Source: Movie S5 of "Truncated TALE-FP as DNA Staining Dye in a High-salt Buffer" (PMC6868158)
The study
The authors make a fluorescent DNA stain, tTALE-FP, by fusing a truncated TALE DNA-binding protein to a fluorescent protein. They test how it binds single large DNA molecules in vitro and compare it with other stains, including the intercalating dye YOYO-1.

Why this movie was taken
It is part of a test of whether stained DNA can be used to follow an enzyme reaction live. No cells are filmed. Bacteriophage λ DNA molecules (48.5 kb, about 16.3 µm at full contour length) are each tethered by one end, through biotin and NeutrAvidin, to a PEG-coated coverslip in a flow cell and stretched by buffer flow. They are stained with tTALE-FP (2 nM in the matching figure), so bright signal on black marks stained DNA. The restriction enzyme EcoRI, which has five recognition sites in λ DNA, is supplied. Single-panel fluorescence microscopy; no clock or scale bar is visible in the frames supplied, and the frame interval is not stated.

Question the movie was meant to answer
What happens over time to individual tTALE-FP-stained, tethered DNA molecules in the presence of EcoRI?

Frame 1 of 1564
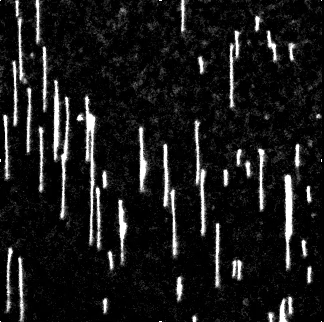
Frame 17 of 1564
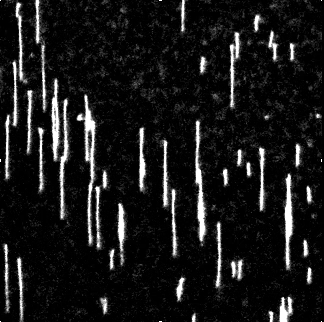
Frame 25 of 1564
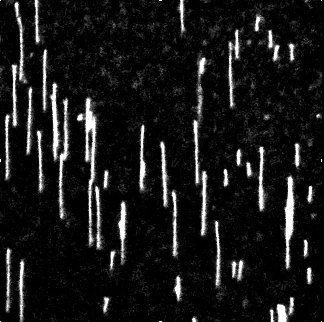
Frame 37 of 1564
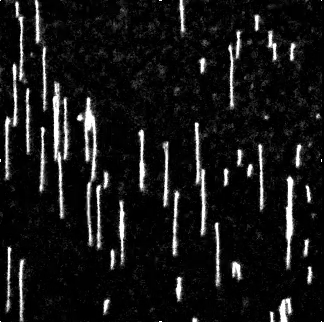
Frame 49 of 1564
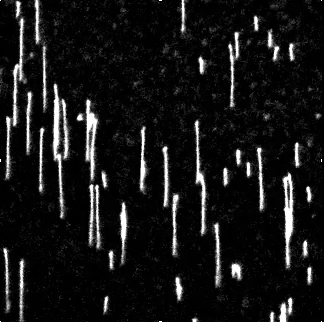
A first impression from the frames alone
The length left by the first cut changes with time: about 30% early, about 50% or 15% later. Seen: nearly all clear first cuts before about frame 270 leave about 30% of full length, as in most stubs present at frame 1. From about frame 300, most separable first cuts leave about 50% or a compact piece near 15%, and 30% becomes rare. Established: if identical molecules have fixed rates at each site, the mix of first-cut sites should not change as molecules are used up. Inference: there may be two kinds of tether (orientation, site occupancy by stain, or overlap), or early cuts may be several nearly simultaneous cleavages while enzyme is plentiful, with single cuts later. The earlier reading of one constant chance per molecule describes the survivor count but not this change of product. Numbers are small and lengths are read from reduced frames.

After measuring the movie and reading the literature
The first cut site changes during the movie
On 19 separate DNA molecules in one movie, all six first cuts in about the first nine seconds left the same 28% piece, against two of thirteen later, but why the cut position changed is untested and leftover enzyme from another experiment is not excluded.

What is missing comes first. There is one movie, no second EcoRI movie with readable steps, and no record of enzyme arrival. The cause of what follows is therefore untested.

EcoRI has five sites in λ DNA. The DNA is joined to the glass through an oligo for one end, so the length of the piece left behind should tell which site was cut. I followed full-length molecules at every third frame and found single-step losses to a few lengths, about 32, 18 and 9 px from 64 px. In 19 isolated molecules, all six first cuts before frame 270 left 18 px; two of thirteen later cuts did. An automatic detector agreed with my reading in 19 of 19, and a permutation on break order gives p=3e-4. With overlapping molecules the counts are 10 of 11 and 2 of 13. The idea came from this same movie, which flatters these values.

By the paper's stretch formula and a calibration inside the movie, the early piece measures 16.4-16.8 kb, fitting site 3; the others fit sites 1 and 4. Rates give weaker support. Site-3 cutting falls (p=7e-4 for all, 0.02 for isolated), but over a shorter window the isolated set is not significant (p=0.086), and the late starts of site-1 and site-4 cuts have p of 0.02-0.09. In stubs present from the start, where no other site competes, an absence of cuts before frame 215 could arise by chance with probability 0.08-0.24.

The first reader's account needs three changes. Stubs present at frame 1 are a different, shorter class, calibrating to 14.4-14.5 kb. Several early cuts at once are disfavoured: no intermediate appears in the early breaks viewed, and the one released piece that snagged was 38 px, as for an uncut remainder. Opposite tether orientation is disfavoured by the single oligo.

Three explanations stay open: site rates shifting as buffer or stain was exchanged (about 40%), molecules that differ at site 3 (about 25%), and XhoI carried over from Movie S3's experiment (about 20%). The last fits the frame-1 stubs and is separated from the early wave by only 2-3 px. Falling background may be wash-out or bleaching.

The source paper plots one molecule from this movie, following the late pattern, with no distribution of first sites. Searches found no time-dependent site choice. A fresh chamber, never exposed to XhoI, with enzyme arrival recorded, would decide.

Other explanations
1. Molecules differ (about 25%): some have a fast site 3, others a blocked one (stain, surface, modification). For: after a first cut to 32 px only two isolated molecules are seen to pass through 18 px (frames 503, 847), and two keep 32 px to the end; the stub-only onset test does not reject this. Against: it does not account for absent early 9 px cuts in all molecules (chance 0.001-0.017 if cutting began at frame 100). Tether orientation, the first reader's version, is disfavoured: one oligo for one end, and 32-18-9-4 px steps in order.

2. XhoI carry-over or a pre-cut population (about 20%). For: Movie S3 used XhoI (15.0 kb product); frame-1 stubs calibrate to 14.4-14.5 kb (13.7-15.3). Against as source of the early wave: early remnants are 2-3 px longer, interval 15.6-17.7 kb. Still open: the gap is small, and the one clean matched site-3 remnant (16.5-16.7 px) sits between the groups. Reuse of a chamber is not stated.

3. Several near-simultaneous early cuts (under 5%). Against: no 50% intermediate in the early breaks viewed at every third frame; one snagged released piece was 38 px, near the 37.5 px I calculate for an intact 31.7 kb remainder, shortening only near frame 258. This is one piece.

4. Chance with fixed rates (about 10%): p=3e-4, weakened by post-hoc choice and 19 molecules.

5. Bleaching, flow or threshold drift: shifts of a few px, smaller than the class gaps.

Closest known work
Nearest opened: PMC6868158, the source; same movie, one four-step kymograph. Left as new: the first-cut product across 19 isolated molecules and its shift with time.
PMC4705684 (opened, searched for digestion): an earlier protein stain for large DNA; no EcoRI digestion passage found.
PMC7775078, PMC6097692, PMC6822723 (titles and openings only): digest efficiency, flanking preference of other enzymes, EcoRI specificity theory; none on site choice over time on λ DNA.
From memory, not opened: 1970s bulk work found EcoRI sites in λ cut at unequal rates. Unequal fixed rates alone would not change the mix with time. The absence from print rests on openly licensed papers only.

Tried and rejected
Reading overlapping molecules as 50% products (frames 88 and 145 are 18 px remnants over another molecule). Pooling frame-1 stubs with early cuts (lengths differ). Simultaneous cleavage (no intermediate). First automatic tracer (fired on dim gaps), replaced in a check. Call-13 calibration included poor full-length traces (s.d. 4-11 px) and failed after frame 855; a check repeats it with short traces removed and a bootstrap. S3 and S4 as repeats. A stub-only test of late onset was run and was not significant. One edge-cropped molecule and bundles were not scored.

